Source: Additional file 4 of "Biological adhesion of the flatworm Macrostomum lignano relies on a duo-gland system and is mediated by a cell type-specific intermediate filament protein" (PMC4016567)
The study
The authors describe the adhesive organs on the tail plate of this small (up to 1.5 mm), transparent marine flatworm, which can attach to a surface and release again repeatedly. Each organ has an adhesive gland cell, a releasing gland cell and a supporting anchor cell. They use RNA interference to test the role of macif1, an intermediate filament gene, in attachment.

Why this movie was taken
It shows live macif1 RNAi animals 9 days after their tail plates were amputated. They were kept in macif1 double-stranded RNA while the tails regrew. Untreated controls are in a separate movie (Additional file 3). Whole animals appear pale on a dark background, in a single panel; no fluorescent marker is described. The text cites this movie when discussing water currents. A tube-like object is visible in the last frame; the paper does not say what it is. No clock or scale bar is visible in the two frames supplied, and the frame interval is not given; many frames are repeats.

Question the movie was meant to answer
How do the treated animals move and behave on the surface, and do they stay in place or move when the water around them is disturbed?

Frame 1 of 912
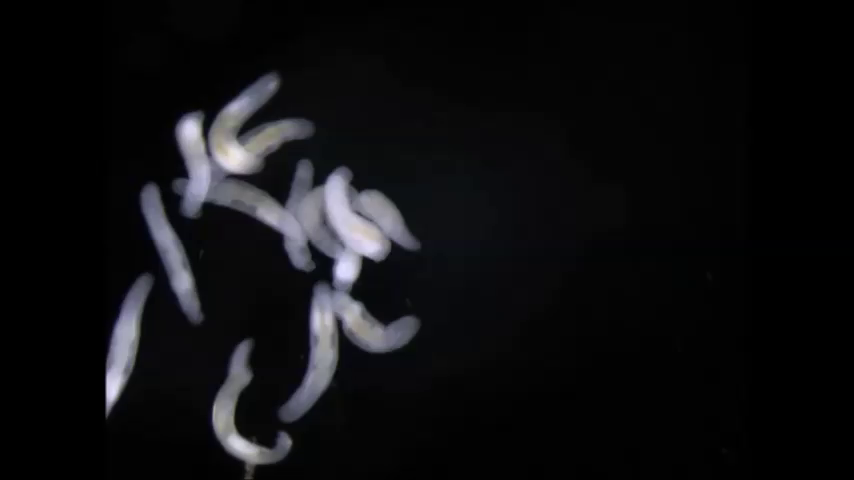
These flatworms normally glide on ciliated epidermis, steer with body-wall muscle, and hold on with adhesive organs in the tail plate. In each organ, the adhesive gland cell secretes the glue and the releasing gland cell is thought to free the animal again. Both gland necks pass through the anchor cell, a modified epidermal cell whose microvilli form a collar around the secretion. Intermediate filaments probably carry pulling forces through this cell to the underlying tissue, so losing macif1 could leave the glue made but poorly anchored. Nine days earlier these animals lost their tail plates; since neoblasts supply new cells in flatworm regeneration, the replacement organs formed while macif1 was being silenced. Disturbing the water tests whether they bear load.

At the start, a dozen or so worms lie loosely crowded, several crossing over one another. Their bodies range from nearly straight to strongly curved, which fits working body-wall muscle, and yellowish material along the midline is probably gut contents. The crossing bodies suggest that not every worm is flat on the surface, but one still image cannot separate attached from resting worms. Nor does it resolve the adhesive organs, so any attachment defect must be judged from how the animals move.

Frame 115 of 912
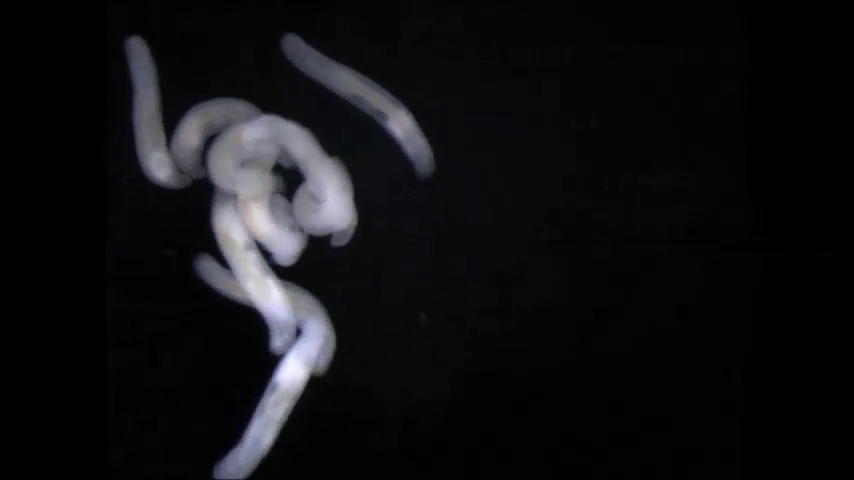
The treated worms remain active, so silencing macif1 has not obviously impaired their ability to move. They bend into hooks and near-complete rings, straighten again and change partners in the pile, while others travel into or out of view. The bending needs body-wall muscle contracting more strongly on one side than the other. The travel of straight worms is probably driven by beating epidermal cilia, which are too small to see here.

By now a core of coiled animals lies across one another, with straighter worms beside it. Such close curling also occurs in normal social contact and mating in this species, so it does not by itself show an adhesion defect. No worm can be followed pivoting around a fixed tail, but gliding worms release their tails anyway. The group does not drift in one common direction, so I see no clear water-current test yet. The bodies look larger, probably from a change in magnification, so this should not be read as stretching.

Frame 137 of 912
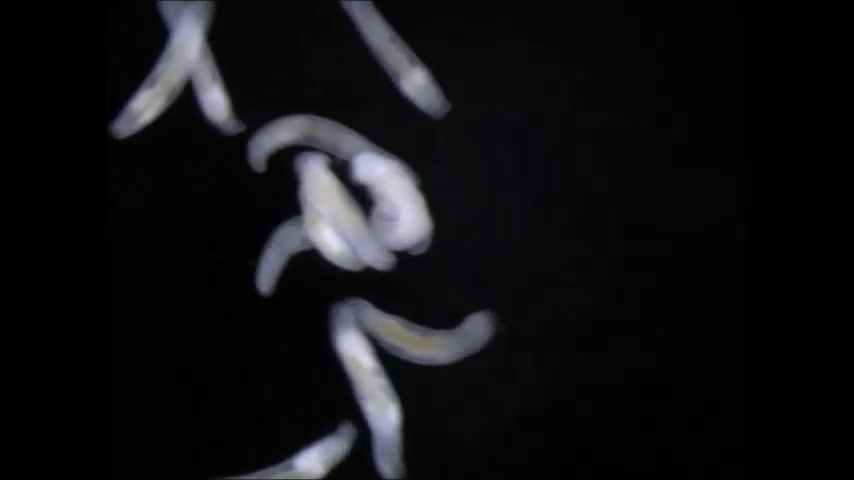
The treated worms are dispersing from the pile, mostly separately, and this again shows working locomotion. Two worms below the core separate from it. One swings its free end outward, as body-wall muscle contracting along one side would do, and finishes in an open curve, while its partner slides away almost straight, probably driven by cilia. A third worm leaves the field below, one withdraws at the opposite edge, and a newcomer crosses a neighbour there. In the core, a tight ring opens into looser hooks and arcs, so those animals were not locked together.

The lower pair stay overlapped at one end, but that meeting point moves with them, so it is not a tail fixed to the substrate. The core and several neighbours also share a modest sideways shift, which could be slow water drift or movement of the dish. Because individual worms leave in different directions, this is not a clear test of attachment, and no tail can be seen holding or letting go.

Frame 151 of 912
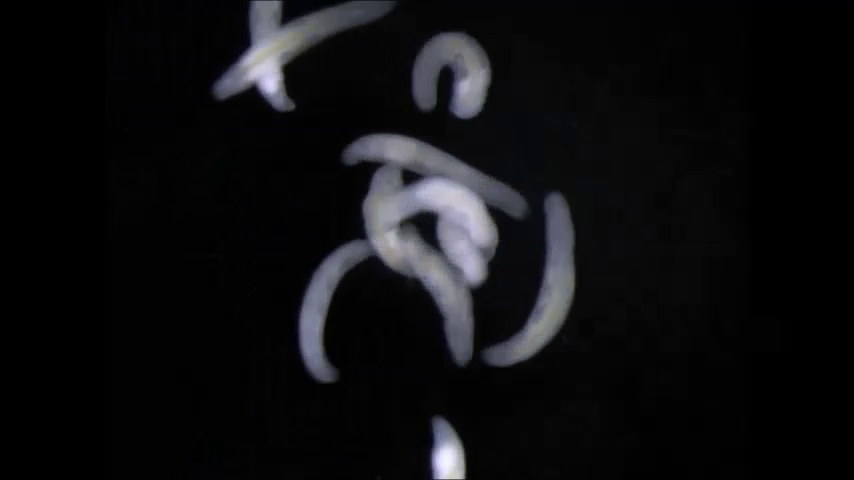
The treated worms go on bending and separating, so their body-wall muscle still works in localised, one-sided contractions. The lower pair has come fully apart: one slides on out of the field, probably by ciliary gliding, while the other rests alone in an open arc. Their parting supports the view that the overlap was only passing contact. Beside the core, a worm draws more of its body out from under its neighbours and curls into a C, and the upper arched worm straightens. What is probably the formerly straight worm above the core has folded into a tight U, with its ends almost together.

The core and several neighbours also keep shifting the same way, by roughly a third of a body length since the last note. No worm is clearly left behind as a fixed anchor. That would fit unattached animals carried by water, but with no substrate landmark, a moving dish or camera explains it equally well.

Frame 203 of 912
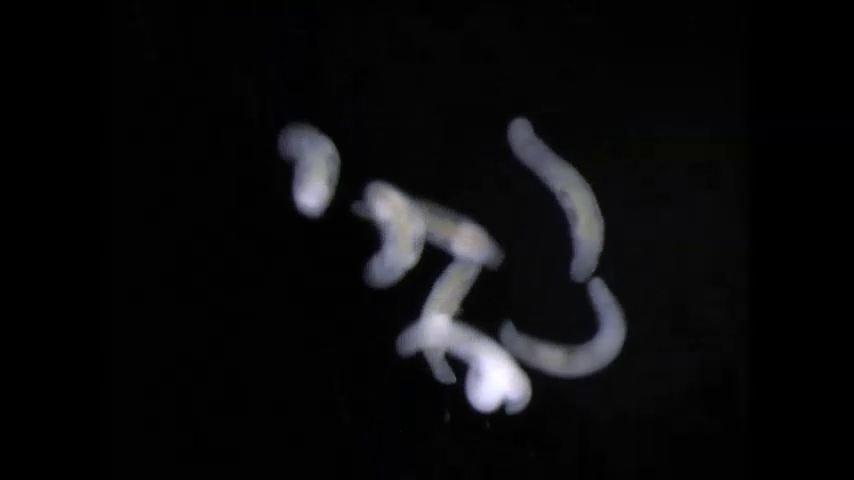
The treated worms keep crawling and reshaping under their own muscle power. Two worms straighten and leave below, one pulling free from the core, while the upper crossed pair separates and one member hooks over a new neighbour. The tightly U-shaped worm opens into a short, thick body, then becomes longer and slimmer. Relaxing longitudinal muscle with contracting circular muscle would do this, although tilt could add to the apparent shortening. In the core, the bent worm beneath straightens and another swings an end across it. The brightest worms stay bunched, but nothing shows that adhesive organs hold them together.

The later common shift is shared by the core, several separate worms and two tiny specks. This makes movement of the dish or view more likely than selective loss of grip, although suspended specks could drift too. Relative to them, some worm ends barely move while the rest of the body reshapes, but it is unclear whether those ends are tails or attached. Attachment thus remains untested.

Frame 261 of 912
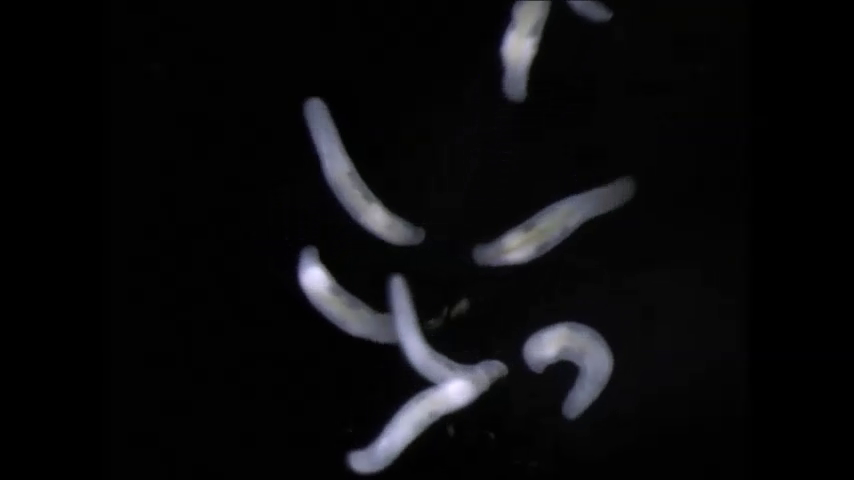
The treated worms break up the pile under their own power. After a small early shift, a flake beside the core stays still while worms leave in different directions, so current or dish movement cannot explain the dispersal. The worm beneath the core slides out lengthwise and follows another from the field, probably by ciliary gliding. The formerly crossed worms slide apart, the ring-shaped worm uncurls, and the bright hairpin opens into two crossing bodies as their body-wall muscle relaxes.

The worm beside the core is more informative about attachment. It keeps one end nearly in place while the other straightens and swings, then shortens sharply and bends into a C. This could be a regenerated tail plate holding on, which would suggest some remaining grip, but I cannot identify the end as the tail, and a resting body could pivot similarly. No evident current has yet loaded that possible hold.

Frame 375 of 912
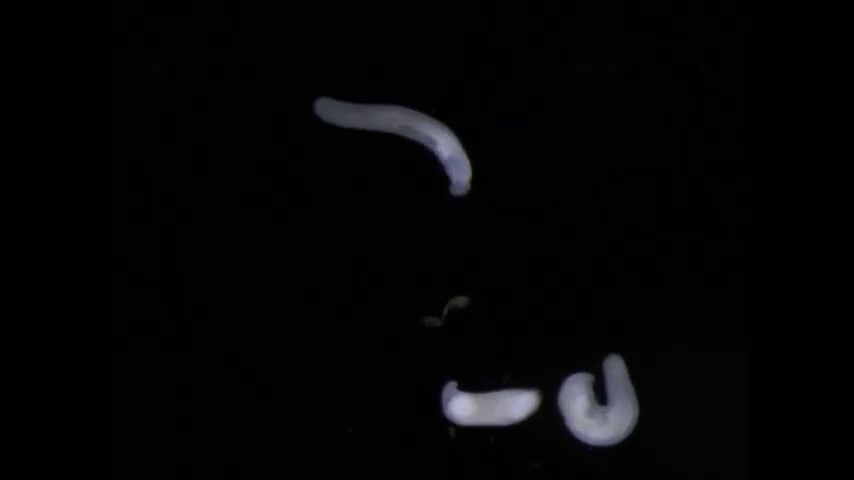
One treated worm now gives the best sign yet of a possible hold. The bright worm left from the core keeps a narrow, translucent end bent like a hook and, after a small early shift, nearly in place, while its body swings from one side, through below, to the other and then shortens. Asymmetric body-wall contraction would drive the swing and longitudinal muscle the shortening. That end is probably the regenerated tail plate, because it seems to lie beyond the gut, but the front tip is clear too. A resting end could also serve as a pivot, so this is not proof of adhesion.

Its neighbour, my earlier candidate for a hold, keeps one end near its place while straightening, then shifts it and recoils, by release, slippage or simple crawling. The other worms glide away in different directions, leaving three in view. The flake stays still, so no evident current has tested either hold.

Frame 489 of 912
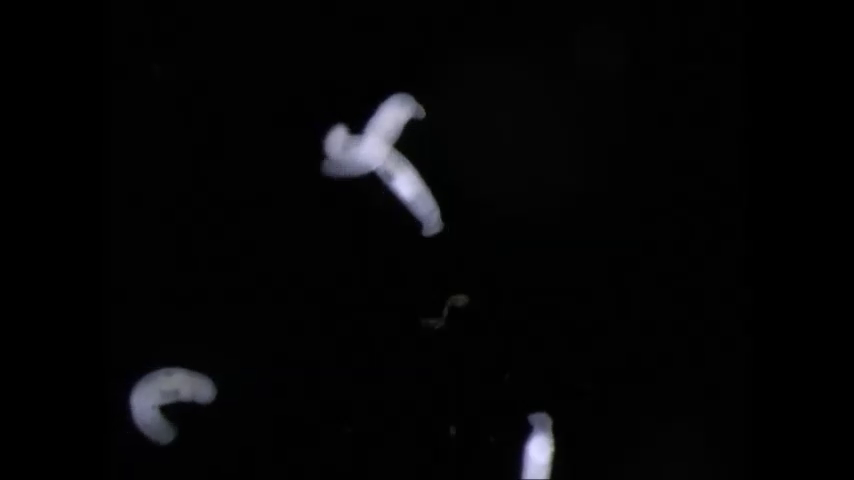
The treated worm that gave the best sign of a hold gives up that place without any evident current, then stops again. It first stretches away while its hooked, clear end stays nearly in place until about frame 411, as relaxing longitudinal muscle with contracting circular muscle would allow. That end then trails after the body for less than half a body length. From about frame 459 it stays almost motionless just inside the field, spread as a widened plate, while the body lies beyond the edge. Trailing and the plate shape support my view that it is the regenerated tail plate, and letting go then resting again would fit release and re-attachment, but failed glue or mere resting would look alike.

The neighbour uncurls and glides past the still flake with its rear end following freely, probably driven by cilia. It reaches a worm that had recoiled into a ring and reopened, and the two cross, which fits ordinary contact. A newcomer glides in straight, then keeps one end almost fixed while its front swings and curls, making another possible hold. Muscle and gliding clearly work, but resistance to moving water remains untested.

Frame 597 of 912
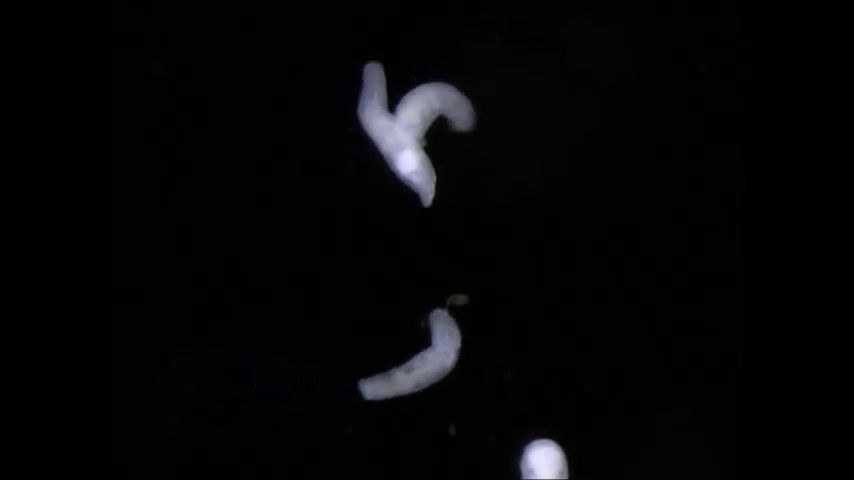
The treated worms show another possible hold. The crossed worm with a bright body toward one end keeps that end nearly in place after an early small pull inward, while the rest stretches, shortens and swings, as circular, longitudinal and one-sided muscle contraction would do. The bright body is probably a maturing egg, which lies toward the rear in this species, so the near-fixed end is probably the tail. Regrown glue organs may therefore grip lightly despite the RNAi, though resting tissue could also serve as the pivot.

The plate left at the field edge draws in by about frame 521 to a blunt, bright end, as longitudinal muscle would do, and then barely moves; most of that body is out of view, so whether it is held cannot be told.

The crossed worm's partner loops into a ring, then swings its long end outward while its other end stays at the first worm's flank. Contact alone could explain that.

The C-shaped worm, probably the newcomer, uncurls and glides up to the flake with its rear following, so its earlier hold, if real, ended without force. The flake remains still, so no evident current has yet tested grip.

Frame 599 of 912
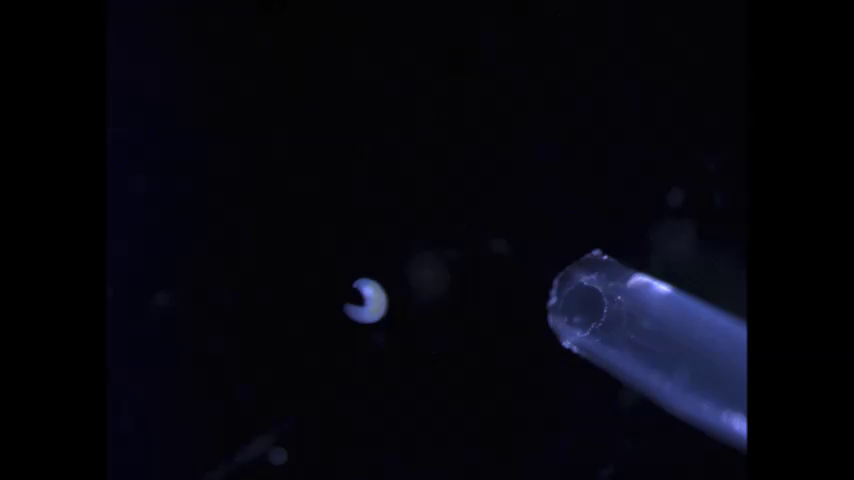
The movie seems to cut to a new test here, so this is not the earlier worms' response: within two frames every worm and the flake are gone, and the magnification is probably lower. The possible egg-bearing worm's hold therefore ends unresolved, neither released nor broken as far as I can see.

A single treated worm now lies curled into a tight C, its ends almost meeting, facing the open mouth of a tube. Longitudinal muscle contracted along the inner side would hold this shape, with the yellowish gut contents following the curve. The worm may be recoiling from a disturbance, or it may be loose in the water with no grip to stretch against, but the crowded worms also curled like this undisturbed.

The tube is probably a pipette tip, brought in to push or draw water past the animal. If so, regrown adhesive organs may at last be put under load; whether the tail is attached, or water is flowing, cannot be told yet.

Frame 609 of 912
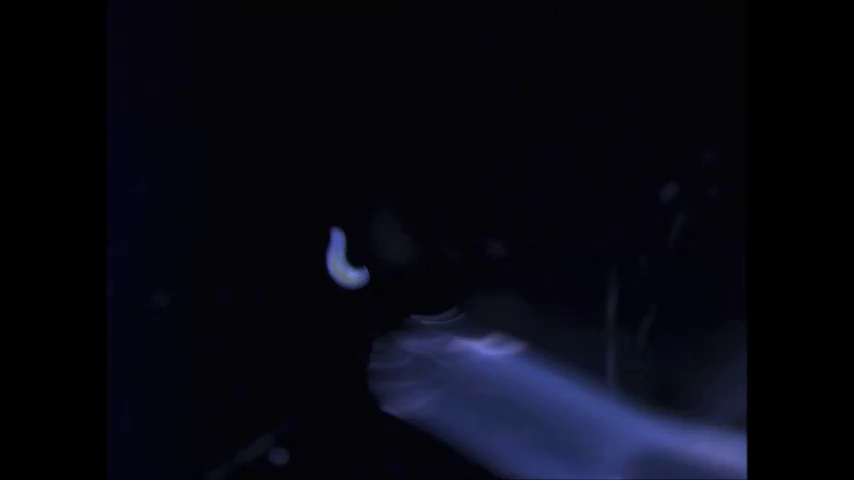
The treated worm uncurls as the tube closes in, and this could be its first response to a load, though not yet proof of hold or of slip. Its tight C opens into a J: one end swings out to point away from the tip and the middle of the body shifts by more than half a body length. The other end creeps less than a body width. Longitudinal muscle on the inner side probably relaxes, perhaps while water pushed ahead of the tip carries the looser end outward.

A weakly anchored regrown tail would give this pattern, but so would a loose worm unrolling as it drifts, and I cannot identify the tail. A flake below stays put, so the dish and view are not moving. The faint patch that follows the worm also lengthens with it, so it is probably its reflection and no tracer of flow. The worm is not swept off, but no strong jet is evident.

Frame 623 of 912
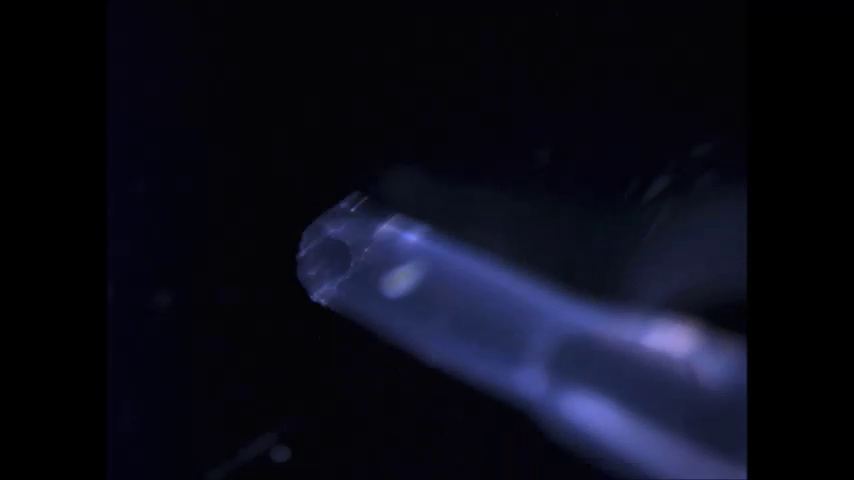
The treated worm is taken by the tip, and if its tail grips at all the grip lasts only an instant. First it straightens further and shifts away by roughly a third of a body length, with both ends moving while the flake stays put, so the nearly still end in my last note was not a lasting anchor. Relaxing muscle and ciliary gliding could do this, or water pushed ahead of the tip. Then the tip sweeps in and the worm is caught half in the mouth at frame 619. Its nearer end has been drawn toward the tip by more than a third of a body length, its outer end has moved less than a tenth, and the body between is longer and thinner. By frame 621 the whole animal is inside, and it then passes deeper while the tip hardly moves, so inflow probably carried it, as suction would.

The brief stretch could be a weak tail hold giving way, but inflow pulling hardest on the nearest part would stretch a loose worm too, and I cannot tell which end is the tail. Inside, the worm looks short and oval, from muscular recoil or tilt. Such rapid failure fits regrown anchor cells that bear little load without macif1, but the worm may not have been attached, and strong suction might also dislodge a control.

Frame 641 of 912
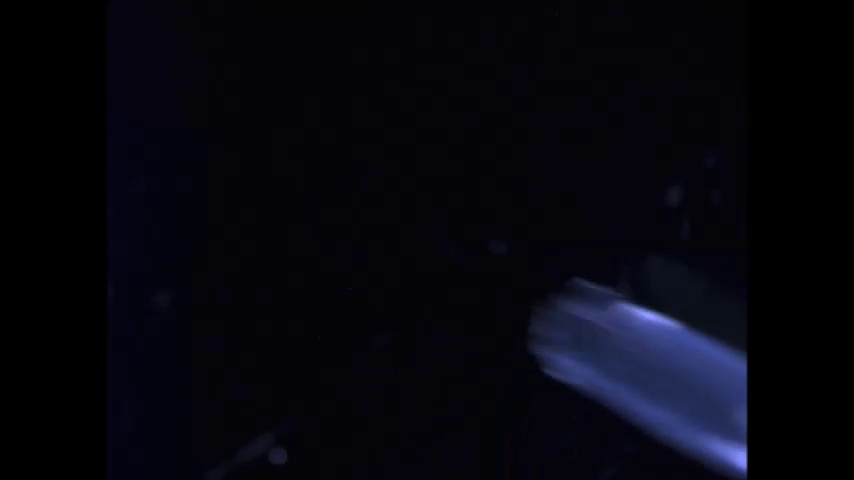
The treated worm is carried off inside the tube with no visible grip on its wall. At first it stays near the mouth and its oval outline becomes a notched comma, so it has curled on itself; longitudinal muscle contracting along one side would do this. That favours recoil over mere tilt for the short shape in my last note, and shows its muscle still works after capture.

The tube then withdraws quickly, and the worm moves still deeper relative to its mouth until it leaves view, so inflow probably continues, which supports reading the tube as a pipette. Its streaked outline is motion blur, not stretching. Adhering flatworms can stick to pipette walls, and a glued tail should have held its place there, but this worm slides freely. That fits weak load-bearing in regrown anchor cells, yet it may simply not have attached in so short a time, and the control comparison lies in another movie.

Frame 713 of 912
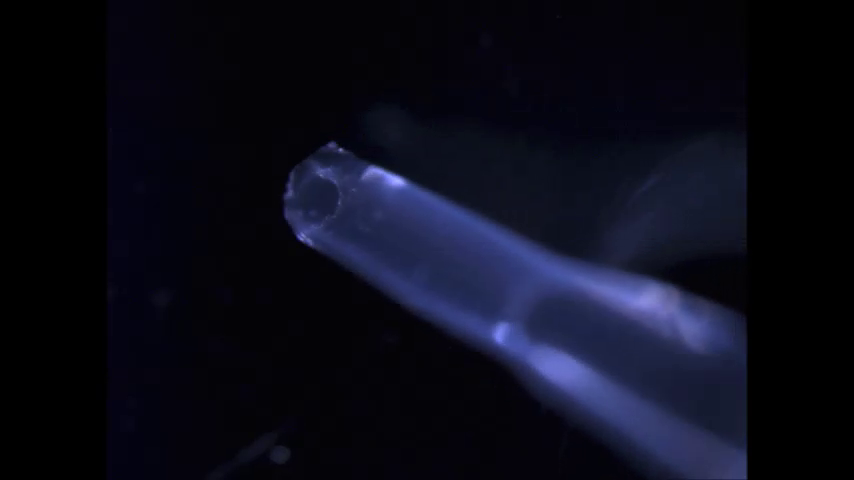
The treated worm is put through load in both directions and neither flow meets a grip that holds. A faint elongated body, probably the same worm, slides out along the inside of the mouth, and the worm then lies free well ahead of the tip, so outflow probably expelled it without its regrown tail sticking to the wall. This strengthens the pipette reading.

Once outside, the worm is a short teardrop, as longitudinal muscle contracting along the whole body would give. It then lengthens into an open curve while moving away by roughly a body length, by residual flow or its own movement. Its muscle therefore still works. As the tip comes up the worm shortens again by about a third, and then one end is inside the mouth while the other still protrudes. Soon none of it is outside, and a pale oval appears far up the shaft and slides farther in while the tip hardly moves. That is probably the worm, drawn in again by inflow, with no stretched, anchored tail seen.

Normal animals can attach and release several times within a minute (PMC6410801), so repeated failure fits weak anchor cells lacking macif1, though it is unclear whether this tail touched a surface.

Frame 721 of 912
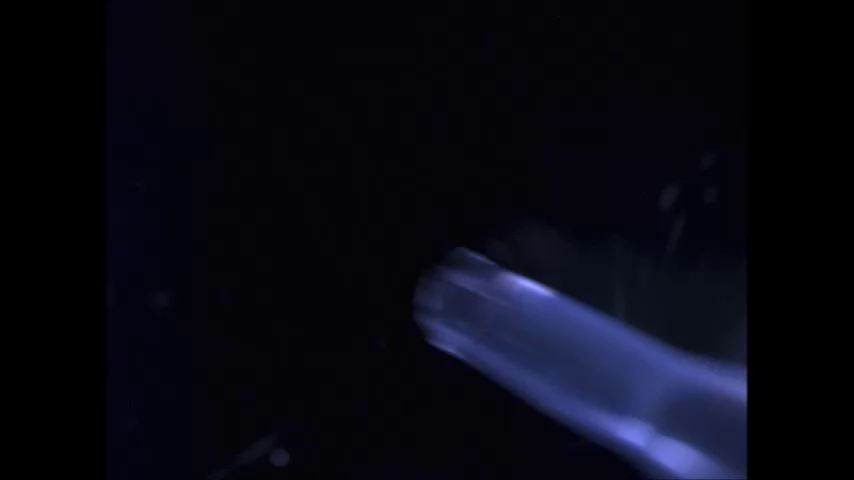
The treated worm is carried off a second time, probably already far up the pipette, so its regrown tail shows no lasting hold on the dish. As the tip draws back quickly, no worm is left on the floor it uncovers or trails from the mouth as a stretched, tail-anchored body, while the flake below stays put. This agrees with the pale oval that I saw pass inward before the tip withdrew.

Whether the worm grips the pipette wall cannot be judged here. A pale, mottled patch far up the shaft travels with the tube and lies along its wall, so it is more likely a wall highlight than the animal, and motion blurs it before it leaves view. Faint marks appearing behind the tube also shift as it withdraws, so they are more likely reflections or drifting debris than attached worms. The interval therefore adds little to the case for weakened anchor cells.

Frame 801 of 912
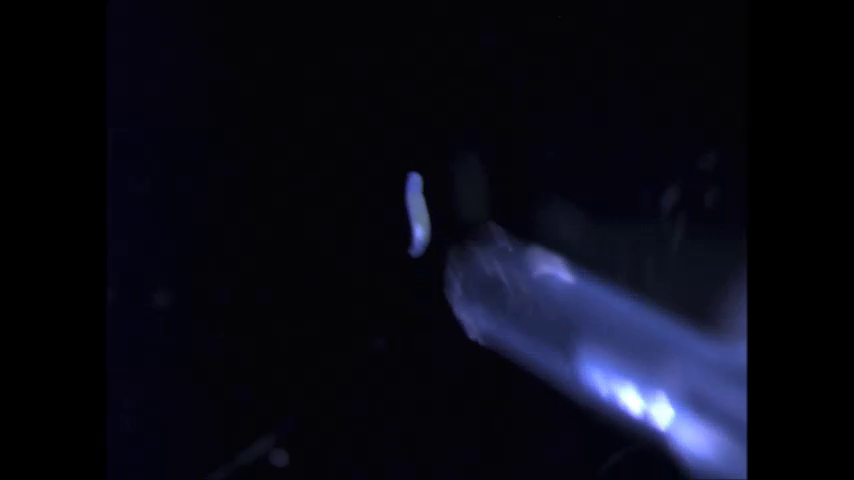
The treated worm is expelled from the pipette again, so its regrown tail has not held it to the wall against outflow. With the tip parked in view, a blurred, elongated body appears inside, lying along the tube. The worm is next seen partly through the mouth, and within a few frames it lies free just beyond it, bent into an S. No part stays behind on the rim, so neither end kept a grip there.

Out on the dish, the crescent straightens into a shallow S as its body-wall muscles change tension. While the tip is still parked, the worm lengthens by about a quarter: one end reaches away and the other stays almost in place for several frames, then follows. This could be a brief tail hold or simply a rear end that follows late, and since the tip is still, gliding or residual outflow moves the worm, not the tip pushing water. Only afterwards does the tip advance, and the worm goes on shifting the same way, with both ends moving while the flake stays put. Over the two stages it travels roughly a body length, so nothing anchors it for long. Another failure to hold against flow fits weak macif1-depleted anchor cells, but tail contact with the wall remains unseen.

